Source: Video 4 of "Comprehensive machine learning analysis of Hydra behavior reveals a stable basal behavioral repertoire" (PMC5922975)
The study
The authors film freely behaving polyps of the small freshwater cnidarian Hydra vulgaris (AEP strain), label the behaviors by eye, and build a computer-vision pipeline that extracts shape and motion features from 5 s windows to classify behavior.

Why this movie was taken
It is one of a set of example clips, each illustrating one of the behavior classes that the authors annotated by hand before training classifiers. A single polyp moves freely in a petri dish (3.5 cm in the methods) on a dark surface under a widefield dissecting microscope. Light comes from the side, so the animal appears bright on a dark background; there is no fluorescent marker. The caption mentions no treatment; glutathione was used in the study only to induce feeding. There is one panel. Recording was at 5 Hz and playback is accelerated 20-fold; the printed clock runs from 0.0 to 42.4 s, about 0.65 s between frames of this file. No scale bar is given.

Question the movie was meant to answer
How do the posture and shape of the body column and tentacles change over the clip, and which type of behavior is this?

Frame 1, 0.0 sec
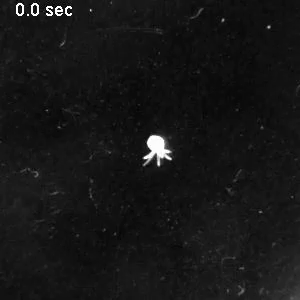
A Hydra polyp is a two-layered tube around a fluid-filled gut, with an adhesive basal disc at one end and a mouth ringed by tentacles at the other. Its epithelial cells are also its muscle: ectodermal cells carry contractile fibres running lengthwise, endodermal cells carry fibres running around the column, and an elastic matrix, the mesoglea, lies between the layers. Because the gut fluid acts as a hydrostatic skeleton, lengthwise shortening makes the column short and fat, while circular narrowing or relaxation of the lengthwise fibres lets it lengthen. From other work, separate diffuse nerve networks are active during contraction bursts and during elongation; nothing here reports their activity.

The polyp starts strongly contracted. Its column is drawn into a near-sphere, and its five or so visible tentacles are short, stubby spokes splayed from the oral end, so the ectodermal lengthwise fibres have probably shortened in both. The foot is presumably on the opposite side, hidden in the rounded body; some foreshortening is possible if the column points toward the camera. One frame cannot tell whether this ball is being held, still tightening or about to relax. The coming posture changes, over tens of seconds, should identify the behavior.

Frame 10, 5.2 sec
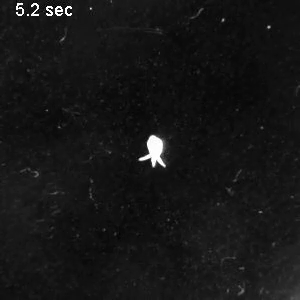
The polyp is beginning to let go of its ball posture. Over 5 s the column changes from nearly round to a somewhat longer, narrower oval, and the end opposite the tentacles becomes more tapered. The gut fluid is nearly incompressible, so lengthening with narrowing is what one expects if the ectodermal lengthwise fibres relax while mesoglea recoil or the endodermal circular fibres squeeze the tube; the frames cannot separate these. A tilt of the column toward the plane of view could add to the apparent length.

The tentacles do not simply follow the column. For 1.8 s six of them stay thin and splayed in three pairs and even reach out slightly. Between 1.8 and 2.4 s they all shorten at once into three short, thick stubs, and they re-extend only partly by 5.2 s. Such an abrupt, shared shortening suggests a pulse in the tentacles' own lengthwise fibres while the column did not shorten with them. The drop from six arms to three is probably each pair lying together.

The small change in the column fits early elongation, but it could still be a pause between contractions.

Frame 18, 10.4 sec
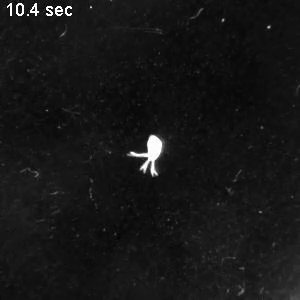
The polyp is relaxing its tentacles and, in the last second or two, starting to bend its column. Over 5 s the arm to one side extends and the others lengthen and thin more modestly, while the column becomes only slightly slimmer, with a more tapered oral end. Hydra tentacles are hollow extensions of the gut, so their ectodermal lengthwise fibres are probably relaxing while fluid and elastic recoil extend them.

The side arm swings outward from the column, and the arm on the opposite side swings in the same rotational sense by some 50°. From about 8.4 s the oral half of the column leans the same way by roughly 15°. A shared turn like this points to the crown being tilted by slightly greater lengthwise tension along one flank, rather than to each arm acting alone.

From about 9 s the arm tips fork, and a thinner tip emerges beyond a bright knob on the side arm. Branched tentacles are unusual, so these are most likely neighbouring tentacles that lay together and are now separating. Part of the side arm's near doubling in length is therefore probably a second tentacle emerging from overlap.

The far end of the column stays put, consistent with an attached foot. No new contraction appears, which favours relaxation over a brief pause.

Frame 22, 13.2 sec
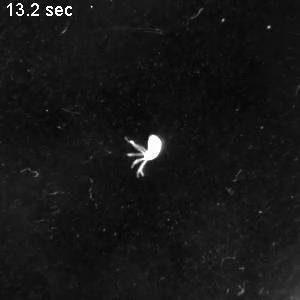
The polyp is now bending its column, which turns the oral end toward the side where the long arm lies. Over about 3 s the crown swings steadily through roughly 30–40° while the opposite end stays in place. The flank on that side becomes straight to slightly hollow and the other bulges, turning the tapered oval into a bean shape. Because the column barely lengthens, ectodermal lengthwise fibres have probably shortened more on the inner flank than on the outer one, with the gut fluid keeping the tube stiff enough to curve. A roll or tilt of the column could add to the apparent turn.

All the arms rotate the same way, continuing the shared turn that began in the previous seconds. One forked arm has separated into two, supporting overlap over branching, and about six tentacles can again be made out. The behavior now looks more like bending or swaying than simple elongation.

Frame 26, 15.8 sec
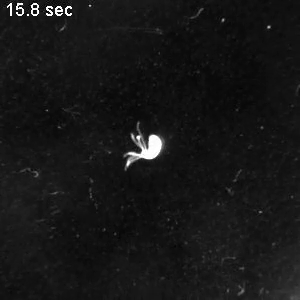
The polyp keeps bending the same way, curling its bean-shaped column into a comma. The crown swings a further 30–50° in under 3 s, fastest before about 15.2 s and then slowing, while the foot end stays in place. The inner flank hollows further and the outer flank stays smoothly convex, again fitting stronger ectodermal lengthwise shortening on one side. Because the curve itself deepens, roll or tilt alone explains this poorly. The tapered oral end reaches out a little more, so slight lengthening may accompany the bend.

The tentacles are mostly carried by the crown, but they do not all turn equally, and a gap opens between an inner and an outer group. The shorter, knob-tipped tentacle now stands clear of the long arm it lay along.

With no whole-column shortening, this is not a contraction. The column is curving along its length rather than pivoting straight about its foot, which favours bending over swaying of the whole body.

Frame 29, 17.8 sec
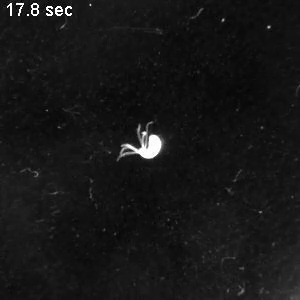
The polyp keeps curling the same way, now more gradually, bringing its crown round toward its own foot end. In 2 s the tentacles turn about another 20–30° with no reverse swing, while the foot end stays in place and the notch on the inner flank tightens. The ectodermal lengthwise fibres there have probably stayed short or shortened further, while the longer outer flank lets the column curve. With little change in overall column size, this remains a one-sided bend. Its single direction does not by itself exclude swaying, since the study's own body-swaying example also goes one way, but there the column pivots nearly straight about its foot, whereas here it curls.

The tentacles add movements of their own. The inner arms now stand alongside the foot end, and the longest hooks its tip toward it. Water drag would make tips trail the turn, but this one leads it, so local one-sided fibre shortening is more likely, though contact or tilt could contribute. The outer arms separate and their tips still trail, which fits passive drag.

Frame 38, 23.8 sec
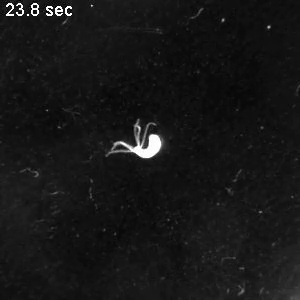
The polyp is now lengthening its column while staying bent, and the turning of its crown comes to a stop. Over 6 s the crown moves steadily away from the anchored foot end, the column slims modestly, and the tight notch on the inner flank opens into a broad U. The ectodermal lengthwise fibres on that flank have therefore probably begun to relax, with the outer flank lengthening too. Circular-fibre squeeze or elastic recoil would push the gut fluid, and with it the crown, along the curve. Some untilting could exaggerate the lengthening.

The tentacles turn a further 10–15° in the original direction until about 20.4 s and then stop. By 23.8 s the outer arms have started to swing back by several degrees, while the inner arms have hardly moved. The inward curl has therefore reached its limit and is probably starting to ease at the oral end.

The tentacles also extend, most clearly the hooked inner arm and the outermost one, which fits relaxation of their own lengthwise fibres. The short arm's knob fades as that arm thins and its tip meets a neighbour's, suggesting that the knob was a contracted or end-on tip.

The mostly held curve still favours bending, now combined with elongation.

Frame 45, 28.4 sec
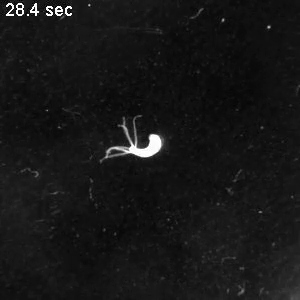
The polyp keeps elongating, and the oral end of its bend is unbending. Over about 4.6 s the crown creeps farther from the stationary foot end, and the oral half of the column slims and straightens, so the U becomes more of a J. The curve persists near the foot. The ectodermal lengthwise fibres on the inner flank have therefore probably relaxed first in the oral half, letting elastic recoil or circular-fibre squeeze extend that part.

All the tentacles swing back together by roughly 15–20°: the inner arms, which had leaned toward the foot, return to upright or beyond, and both outer arms turn the same way. Such a shared rotation means the crown itself is turning back, though each arm's own fibres may contribute. The inner arms also lengthen and thin, consistent with continuing relaxation.

This is a clear reversal of the crown, continuing one that had only begun in the outer arms. The line from foot to crown does not swing back, however, so the column as a whole is not swaying the other way. Loss of curvature in the oral half as it lengthens explains the turn better than active shortening of the opposite flank.

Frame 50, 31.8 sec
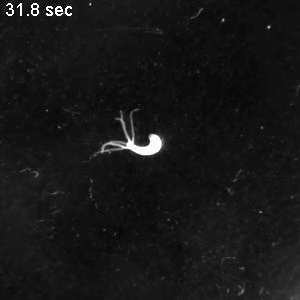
The polyp keeps elongating slowly while holding its bend near the foot. Over about 3.4 s the crown drifts steadily away from the stationary foot end and a little toward the inner side of the curve, at no more than a fraction of a column width. The oral half lengthens slightly, but the basal half stays curled in a hook. Ectodermal lengthwise fibres on the inner flank near the foot have therefore probably stayed short while the oral half continues to give way, though a change of tilt could account for part of this small shift.

The upright arms are carried along almost parallel to themselves, so the crown has hardly rotated. Its turn back, which had been clear in the preceding seconds, has therefore run out without developing into an opposite sway of the column.

The outermost arm's tip now lies over faint background material, so it looks longer and fainter than before; whether that arm has really lengthened cannot be judged here. No contraction appears; elongation from a persistent bend remains the best reading.

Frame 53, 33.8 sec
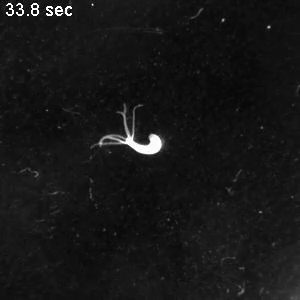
The polyp is bending again in its original direction while still lengthening very slightly. Over 2 s the crown moves steadily toward the inner side of the curve while the foot end stays in place, and the oral half now slopes up toward the crown rather than lying almost level. Every tentacle turns the same way by roughly 5–7°, and the oral half by rather more, so the crown itself has rotated. The straight-line gap between crown and foot hardly changes. The simplest reading is that ectodermal lengthwise fibres on the inner flank, probably near mid-column, are shortening slightly, although relaxation on the outer flank or a roll of the column could look similar.

The crown's earlier turn back has thus given way to a second bend on the same side, with the site of bending now nearer mid-column. No bend to the opposite flank has developed. The tentacles keep about the same length and are mostly carried along.

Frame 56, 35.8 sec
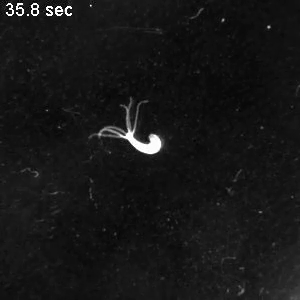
The polyp continues the same bend at a slow, even pace, with no sign of swinging back. Over 2 s the crown rises steadily toward the inner side of the curve by less than half a column width and is now about level with the foot end, which stays in place. The oral half slopes more steeply, while the crown-to-foot gap and the apparent length of the column barely change. Slight further shortening of the inner flank's ectodermal lengthwise fibres near mid-column, with the outer flank yielding, would produce this; a small roll of the column remains possible.

The tentacles all turn together by roughly 5–10° at nearly constant length, so the crown is mostly carrying them. Their tip hooks persist and point in different directions, which drag alone would not explain, so the arms may hold some local fibre tension.

Elongation appears to have paused. A second interval of movement toward the same inner flank, with the column curved rather than pivoting straight, fits one-sided bending.

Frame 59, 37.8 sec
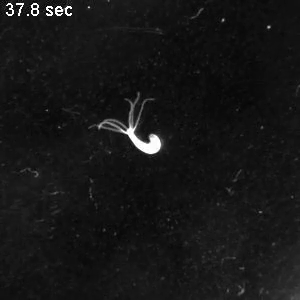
The polyp is still bending slowly in the same direction, now for a third interval. Over 2 s the crown rises at an even pace by a fraction of a column width and passes the level of the foot end, which stays in place along with its basal hook. The oral half steepens while keeping about the same apparent length, and the crown-to-foot gap narrows slightly, so the added curvature lies mainly near mid-column. Stronger ectodermal lengthwise tension on the inner flank there, with the gut fluid keeping the oral half stiff, would make it pivot this way. Fibre activity is inferred, and a small roll remains possible: the tip of the hooked foot end, which was evenly bright earlier, has been dimming over these seconds, as it would if that end were slowly tilting or thinning.

All the tentacles turn with the crown by roughly 5–10° at almost unchanged length, so they are mostly being carried. The outer group keeps its arched shape and crossed tips, suggesting its local tensions have changed little. No bend to the opposite side appears, and the column stays curved, which continues to favour one-sided bending.

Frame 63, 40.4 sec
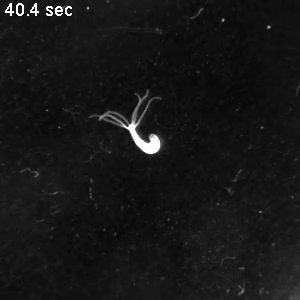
The polyp bends on in the same direction for a fourth interval, now with slight lengthening of the oral half. Over 2.6 s the crown climbs steadily by less than half a column width, ending above the level of the foot end, which keeps its place and its hook. The oral half steepens as if pivoting near mid-column and slims just below the tentacles, while the crown-to-foot gap barely changes. Inner-flank ectodermal lengthwise fibres near mid-column are probably still under greater tension, while relaxation or circular-fibre squeeze lets the oral half extend. The lengthening is small enough that a change of tilt could produce it.

The crown carries all the tentacles the same way at nearly constant length, the inner arms by about 10° but the outer group by only about half as much. Water drag on the arched outer arms or their own local tension could cause such a lag.

The pause in elongation noted earlier may be ending, but with no contraction and no bend to the opposite side, slow one-sided bending remains the best reading.

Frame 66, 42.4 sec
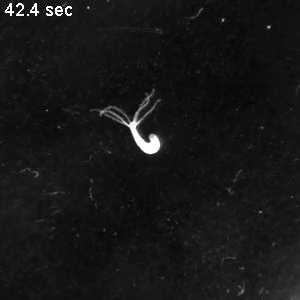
The polyp ends the clip still bending slowly the same way, and its inner tentacles now move more than the crown carrying them. The crown advances by only a small fraction of a column width. The oral half steepens slightly, and the foot end keeps its place and hook, so one-sided ectodermal tension near mid-column probably persists.

The outer arms turn only about 5° and keep their arch, whereas the inner arms lean roughly 10° or more toward the foot side. The innermost arm loses most of its tip hook, mainly between 41.2 and 41.8 s, as its shaft swings while its tip barely moves. Drag on the tip or fading local fibre tension could both do this, so that hook is weak evidence of sustained tension. The neighbouring pair close their fork and cross, which again fits two overlapping tentacles.

Overall, the polyp relaxes from a ball, bends to one side, lengthens while its oral half partly unbends, and then bends again toward the same side. The foot-to-crown line never swings back and the column stays curved, so bending fits better than swaying of a straight body or contraction.

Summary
A Hydra polyp moves by working its epithelial muscle against a fluid-filled gut. When the ectodermal lengthwise fibres relax, or the endodermal circular fibres squeeze, the tube can lengthen; uneven lengthwise tension bends it. The fibre roles are known from other work and were not measured here.

The polyp begins as a contracted near-sphere with short tentacles (0.0 s) and becomes a slightly longer oval by 5.2 s. Between 1.8 and 2.4 s all its tentacles shorten abruptly, then slowly re-extend. The bend starts by about 9 s, makes a bean shape by 13.2 s, and turns the crown quickly until about 15.2 s and more slowly until about 20 s, so tension was probably greater on the inner flank. From 17.8 to 31.8 s the column lengthens and slims while staying curved, probably as that flank relaxes, mostly in the oral half; the crown and all its tentacles turn back by some 20–25° between about 20 and 30 s. From 31.8 to 42.4 s they turn about 30° in the original direction again while the basal end stays hooked and in place. The oral end of the column turns through nearly half a circle over the whole clip.

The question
The column goes from a ball (0.0 s) to a bean (13.2 s), then a longer J (28.4 s), and finally a slender oral half above a basal hook (35.8 and 42.4 s), having roughly doubled in apparent length. The tentacles change from stubs to long, thin arms that are mostly carried by the crown. The frames show these shape changes clearly.

The behavior is best read as bending, combined with elongation out of a contracted state. The main evidence is that the column stays curved along its length and the column as a whole never shortens again. In the study's own body-swaying example the column instead pivots nearly straight about its foot, and it goes one way through some 140°, so a single direction would not by itself exclude swaying. Here the crown does turn back partway, but the line from foot to crown does not, which fits unbending of the oral half rather than an opposite sway. The movie answers the class question only partly: there is one view, the clip ends mid-movement, and the annotators' criteria for separating classes are not given.

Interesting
1. The oral half straightens and turns back while the basal half stays hooked (about 20 to 30 s), and the next bend then forms nearer mid-column (31.8 to 42.4 s). Lengthwise tension may be controlled regionally; from other work, distinct nerve subsets in the body column and in the peduncle act as motor circuits (PMC8144215). I am confident of the pattern but less sure of its cause, since the foot tip dims late in the clip and a slow roll or tilt could contribute. Two-angle filming with calcium imaging of the ectodermal epithelium would test this.

2. The tentacles shorten within one 0.6 s step (1.8 to 2.4 s) while the column does not. Tentacle and column muscle may be driven separately; recordings from other polyps list tentacle pulses as well as contraction bursts among movement-linked electrical events (PMC8144215). I am fairly sure of the shortening and only moderately sure of its cause, because overlap hid some arms. Calcium imaging of both regions, with tentacle lengths tracked in three dimensions, would help.

3. The outer tentacles keep their tips crossed from 28.4 to 42.4 s while their bases turn with the crown. The tips could be clinging together, for example through discharged nematocysts, or they could merely overlap in projection. The tips travel, so they are not fixed to the dish. I am fairly sure they stay together in this view but unsure that they touch. Higher magnification from the side, or gently pulling one arm, would show whether they are linked.

